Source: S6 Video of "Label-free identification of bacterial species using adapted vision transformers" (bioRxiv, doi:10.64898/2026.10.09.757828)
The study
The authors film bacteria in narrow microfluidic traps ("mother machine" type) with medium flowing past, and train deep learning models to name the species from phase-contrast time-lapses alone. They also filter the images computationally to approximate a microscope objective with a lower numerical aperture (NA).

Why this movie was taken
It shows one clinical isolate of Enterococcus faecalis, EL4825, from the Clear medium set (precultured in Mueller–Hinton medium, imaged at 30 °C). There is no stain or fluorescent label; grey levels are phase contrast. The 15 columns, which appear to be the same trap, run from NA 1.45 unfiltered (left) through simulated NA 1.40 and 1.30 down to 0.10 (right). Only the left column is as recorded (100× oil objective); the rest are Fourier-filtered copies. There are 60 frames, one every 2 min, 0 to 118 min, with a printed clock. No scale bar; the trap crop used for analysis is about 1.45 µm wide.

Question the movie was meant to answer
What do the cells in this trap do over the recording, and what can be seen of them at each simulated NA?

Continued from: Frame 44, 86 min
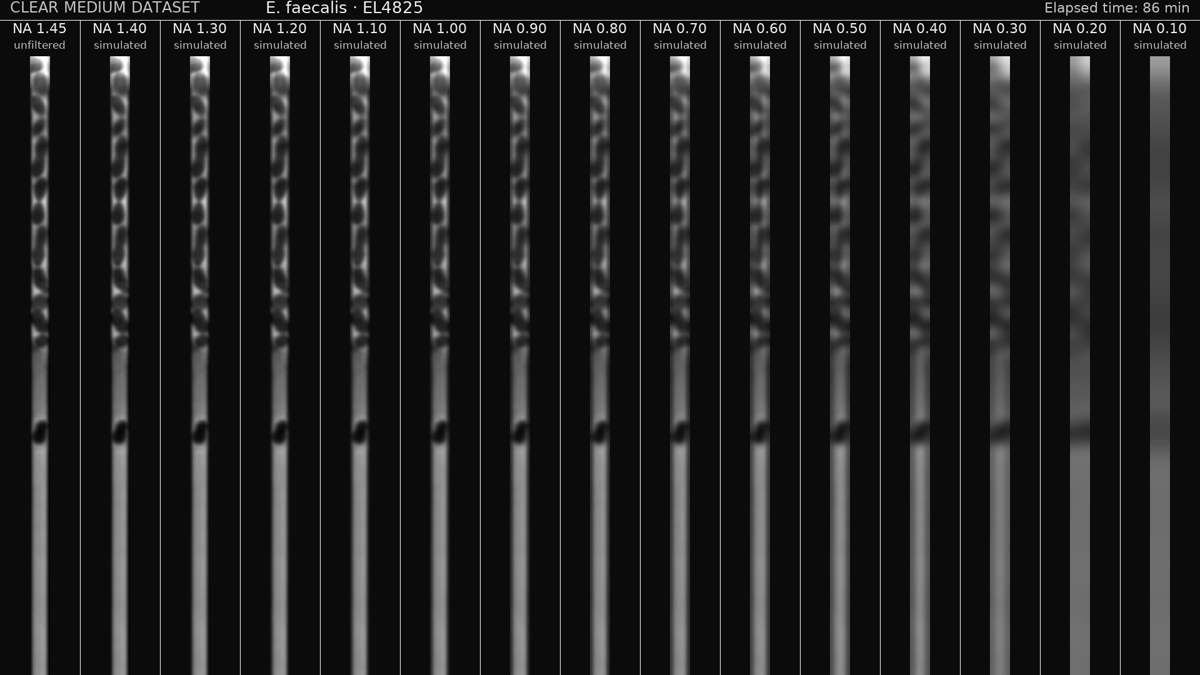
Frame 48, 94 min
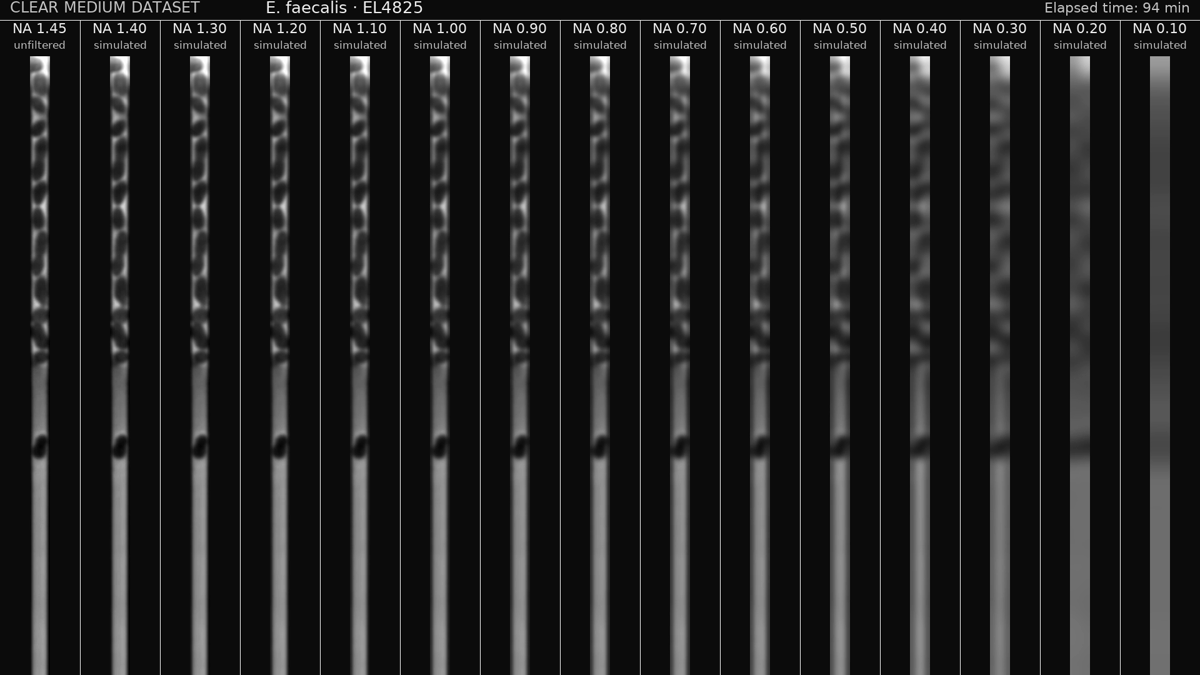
The resident enterococci complete another probable division near the stop while the outer half contributes most of the new length. The two rounded ovals just beyond the large cell had met at a narrow junction. By 88 min the outer one has turned obliquely and a bright gap opens between them, as expected if a closed septum lets the daughters hinge or part; a wall link could remain.

The group lengthens by about 5% in 8 min. Taken with the last interval, that gives a length doubling near 90 min. The cells inward of the bright mid-group gap add only about a third of the displacement. Turning cells filling packing gaps probably account for some of this shortfall, though slower growth there cannot be excluded.

Beyond the gap, the elongated oval lengthens and its waist sharpens, leaving a longer inner lobe and a rounder outer one. This strengthens the next-septum reading, but no gap separates the lobes yet. The slanted cell just outward turns more upright, so part of the group's lengthening is reorientation rather than new mass. The waist blurs below about NA 0.50.

The lone cell retreats nearly as far as the outermost residents, still faintly two-lobed and without measurable lengthening, consistent with transmitted push.

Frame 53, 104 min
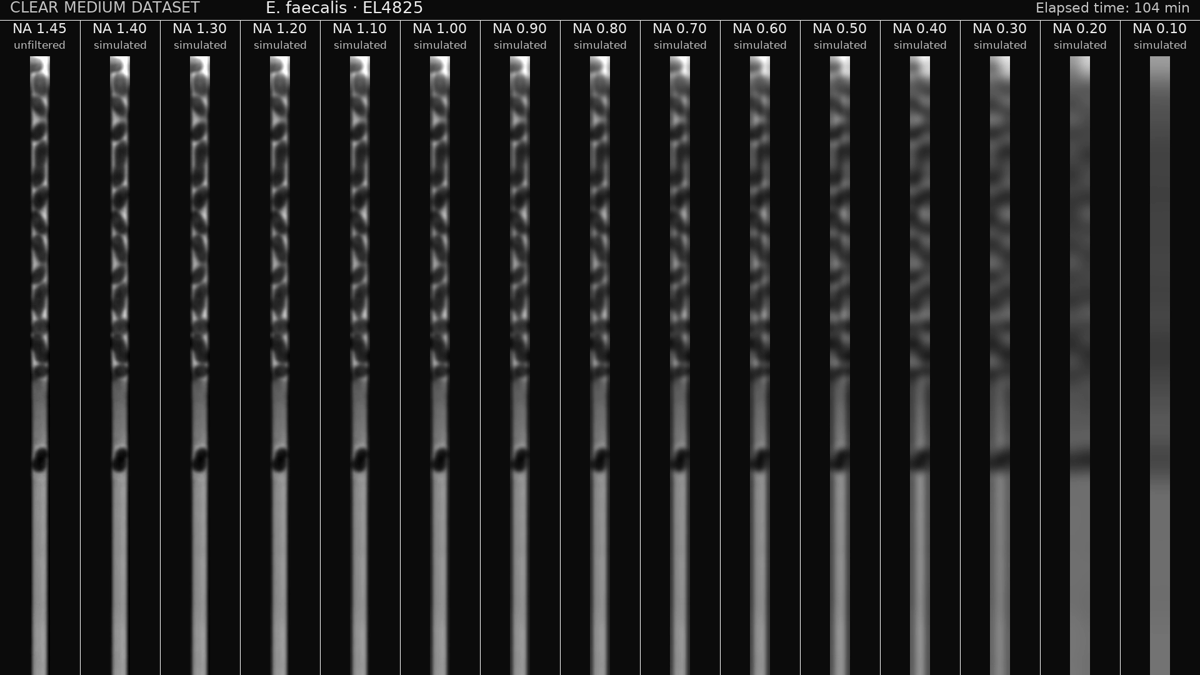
The resident enterococci complete what is probably the predicted division in the outer half, during a brief stall in the group's advance. The waisted body keeps its two lobes until about 100 min; by 102 min the longer inner lobe has tilted away from the rounder outer one, and a bright notch opens between them. A closed septum acting as a hinge would allow this sudden bend, though a wall link may remain. Just before, the round cell inward of them tilts into the mid-group gap and now looks oval, so its earlier roundness was partly orientation.

The group lengthens only about 5% in 10 min, and hardly at all between 98 and 102 min. Growth need not have slowed: from 98 to 100 min the cells inward of the gap still move outward while those just beyond it slip slightly inward, so closing the gap takes up the new length. By 104 min outward movement has resumed, building up from the fixed large cell.

The lone cell stalls and restarts with the outermost residents, two-lobed but no longer. At NA 0.30 slanted banding hints at the new packing, but the separation blurs below about NA 0.50.

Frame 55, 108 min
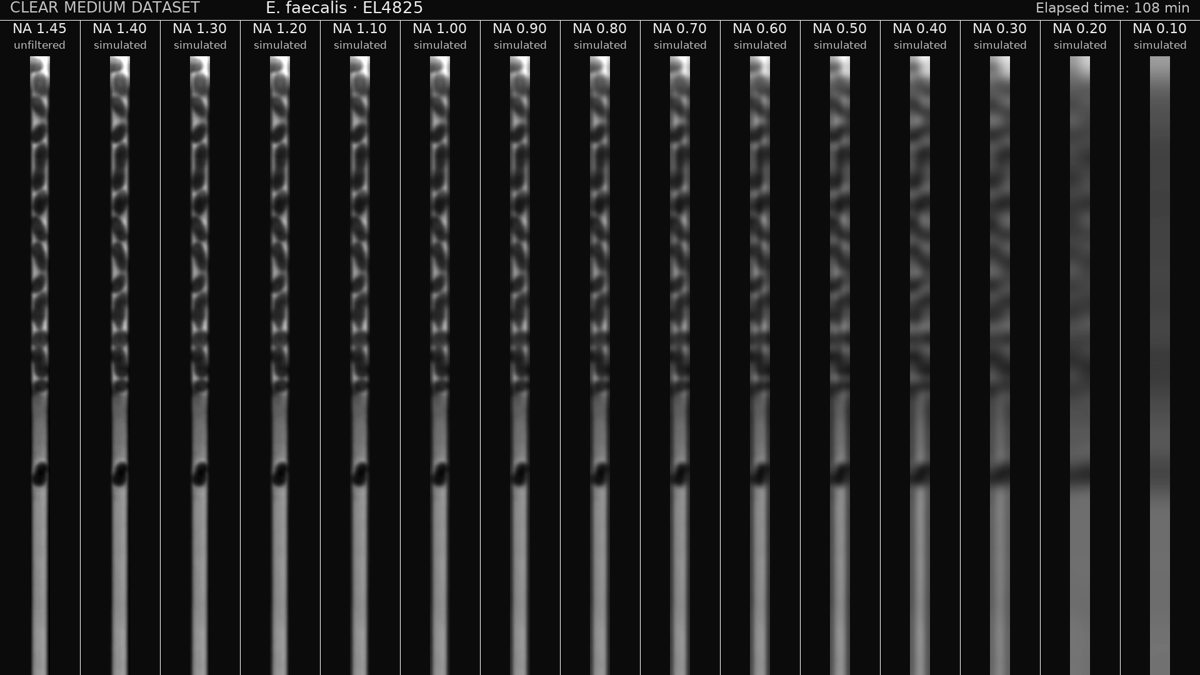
The resident enterococci push outward unevenly, with a jump followed by a smaller step. The group lengthens about 4-5% in 4 min, roughly two thirds of it in the first step. The jump has no single source: displacement rises smoothly from the fixed large cell, reaching about 40% of its final value by the mid-group cells and the rest across the outer half. Every region moves about twice as far as in the next step. A single pair of overlapped cells slipping into line would not do this. A column-wide release of compression that had built up against friction could, on top of continued growth; an uneven interval between these two images could look the same. Averaged over 14 min the length doubling is nearer 110 min, so the jump partly makes up for the stall before it.

The recent daughters travel together at similar spacing, so they may still be linked. The lone cell copies the same large-then-small steps, which strengthens the transmitted-push explanation, but shows no growth. At NA 0.30 the shared shift is visible, but not the share contributed by individual cells.

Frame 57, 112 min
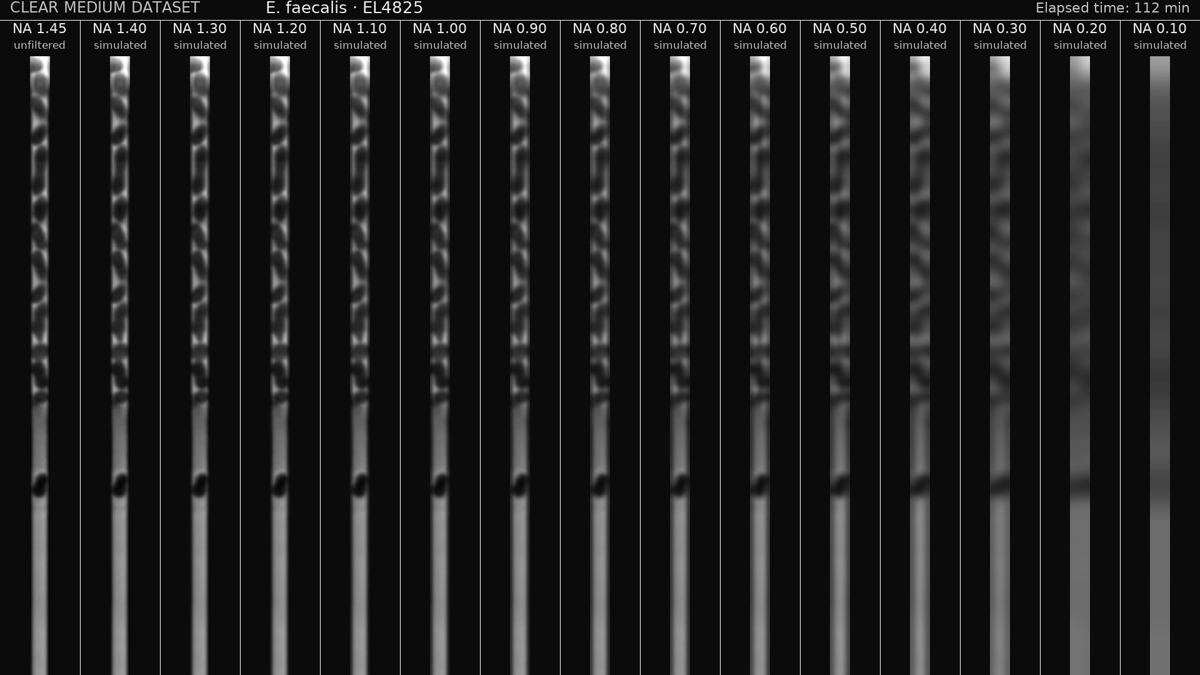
The resident enterococci return to steady outward growth, lengthening the group by about 3% in 4 min in two fairly similar steps. That fits a length doubling near 85-90 min and shows the previous jump was a single event rather than a lasting change of pace.

The balance of new length has moved inward. The large cell against the stop stays fixed, but roughly half the displacement has accumulated by the round cell in mid-group, against about 40% in the last interval, and the outer third then travels almost as a block. This weakens the earlier suggestion that inner cells grow more slowly; they were probably filling gaps. The mid-group round cell looks fuller, through enlargement or turning. The longer recent daughter edges away from its inward neighbour as both steepen, so alignment contributes too. It stays close to its sister, and no new separation is clear.

The lone cell keeps its gap and shows no growth, consistent with transmitted push. At NA 0.10 its smudge still shifts, but the source of the expansion cannot be located.

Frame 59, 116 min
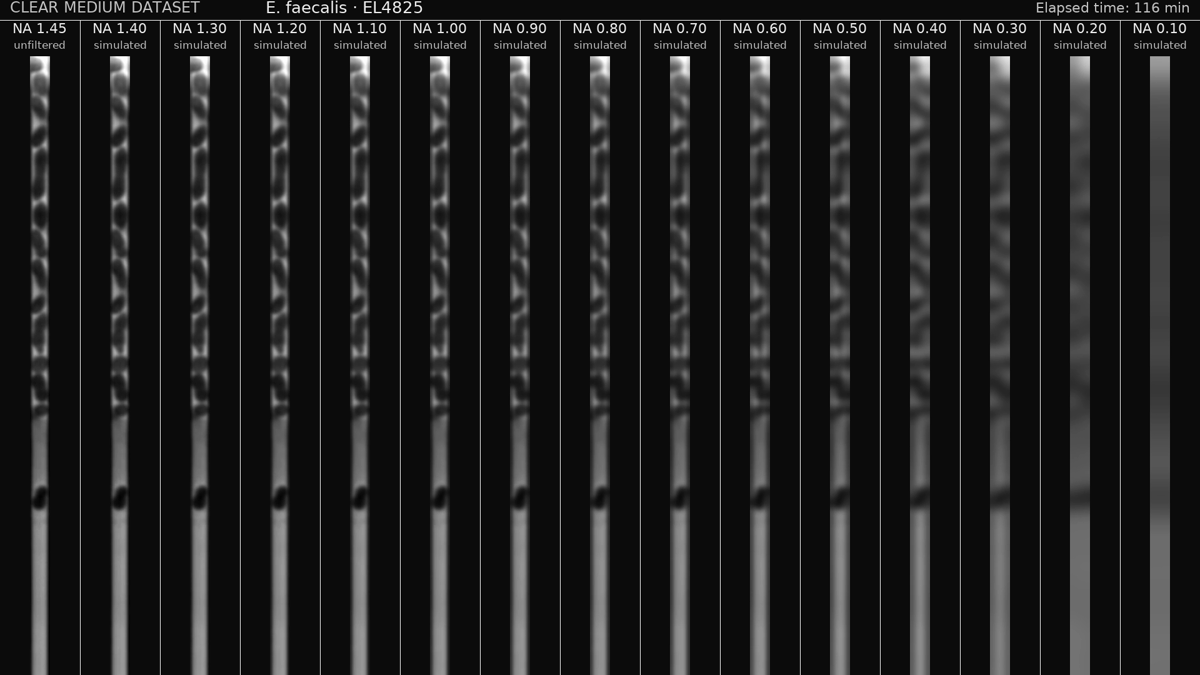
The resident enterococci keep growing steadily, lengthening the group by about 4% in 4 min in two similar steps. The group is now roughly 2.4 times its starting length, an average doubling near 90 min, so the faster and slower spells were probably mostly changes in packing.

The large cell against the stop stays fixed. Nearly half the displacement has built up by the round mid-group cell, much of it across the long two-lobed body just inward, which lengthens slightly without a clear septal gap. The rest accumulates gradually across the two slanted cells just outward and then the shorter recent daughter and the cell beyond it, in roughly similar shares, as expected if most cells are growing. Only the last few residents travel as a block. The recent daughters stay close together, and no new division is clear.

The lone cell moves outward nearly as far, still two-lobed and no longer, consistent with transmitted push. At NA 0.30 the shared shift remains trackable, but these cell-level contributions do not.

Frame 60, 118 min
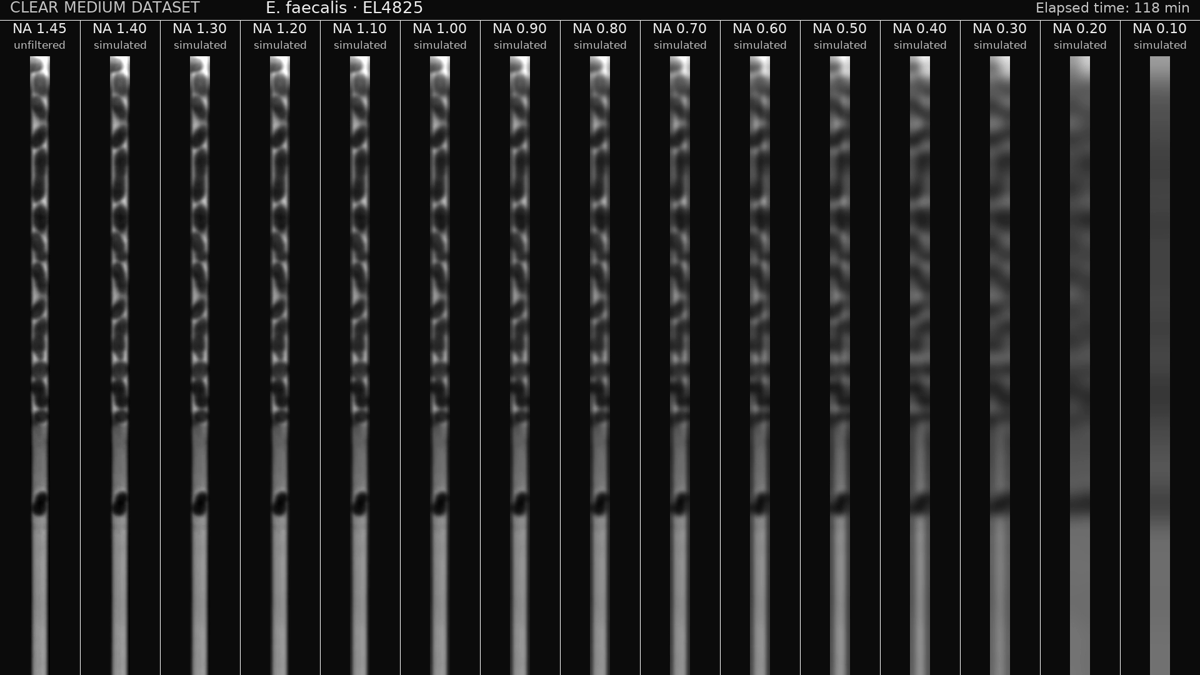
The resident enterococci are still growing as the recording ends, lengthening the group by just under 2% in this last 2 min step. That is compatible with the roughly 90 min average doubling, though one step cannot refine it. The large cell against the stop stays fixed. About 40% of the displacement has built up by the round mid-group cell, and the rest is shared along the slanted cells and recent daughters, with almost none among the last few residents. No new septal gap opens, and the recent daughters stay close together.

The lone cell moves almost as far as the outermost residents, with no measurable lengthening, so it ends as a probably non-growing body carried by transmitted push.

Overall, about eight starting residents have become about twelve separately readable bodies. Four pairs probably arose by division, and another pair resolved from one broad outline that may have been two overlapping cells from the start. Meanwhile the small outermost cell and the large cell against the stop end no larger than they began. Individual cells remain readable to about NA 0.50, group movement to 0.30, and little beyond biomass position at 0.10.

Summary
*E. faecalis* turns wall synthesis into pushing here: each ovococcus elongates, septates and displaces its neighbours away from the stop that holds them. From 0 to 118 min the resident group lengthens about 2.4-fold, an average length doubling near 90 min, and about eight residents become about twelve readable bodies. Displacement builds outward from a large cell lodged against the stop. Stalls at 10-18 and 98-102 min coincide with cells tilting into gaps or settling back, so packing absorbs mass; the faster spell at 32-44 min may partly reflect tighter packing. The jump at 106 min is spread along the whole group, so it is either a column-wide release or an uneven image interval.

Four bodies probably divide. An outer slanted body notches at 40-44 min and separates by 60 min. A mid-group cell becomes two round cells by about 56 min, with a gap from about 70 min. A curved body near the stop resolves into two and opens at about 88 min. One outer daughter lengthens, develops a waist and hinges open at 102 min. A broad round body near the outer end also resolves into two from about 44 min, but may have been overlapping cells from the start.

A lone cell arrives by 12 min and approaches until about 44 min, probably carried by flow toward the stop. It turns and edges inward at 48-52 min, then retreats with the residents. It shows no clear growth. The shaded zone between them probably transmits the push, but its nature is unknown.

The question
The movie answers this partly. Growth, outward pushing and repacking are clear (compare 0, 40, 78 and 118 min). Division is probable at 40-60, 44-70, 56-88 and 94-102 min, but cut septal walls cannot be seen, and tilt mimics constriction.

Outlines and gaps stay clear to about NA 0.70 and readable to 0.50. At 0.30 the group's movement and some slanted banding remain, but divisions do not. The lone cell is still distinct at 0.20; at 0.10 only broad shading and a faint smudge remain. These limits are judged by eye on one trap, so they do not show whether a model could still name the species.

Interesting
1. The large cell against the stop and the small outermost cell do not enlarge while the cells between them multiply. The large cell even shortens by about a fifth at 16-32 min, then stays constant. They may be dormant or damaged, or tilt may hide growth. The small pale body beyond the large cell is not a cell: the same shape sits there in traps of other species, as expected for the wall stop described for this chip type (PMC12416834). A viability dye plus a fluorescent D-amino acid pulse, compared across trap positions, would test dormancy.

2. The lone cell keeps its length to within about 5% for 100 min in the same trap. It may be dead, lagging or another strain or species; tilt could hide slight growth. Moderate confidence. Longer imaging, viability staining and species-specific FISH would separate these.

3. The shaded zone already has a sharp front at 0 min, before the lone cell arrives. It lengthens by about a third up to 32-36 min, holds that length until it meets the lone cell near 50 min, and then fills a gap that shrinks only slightly. No such zone lies ahead of the cells in the *K. pneumoniae* or *S. aureus* traps from the same medium set, so a routine optical halo is less likely. It could be displaced fluid, a lysed-cell ghost or secreted material. The coupled motion is well supported, the identity is not. Membrane, DNA and polysaccharide stains, focal stacks and tracer beads would help.

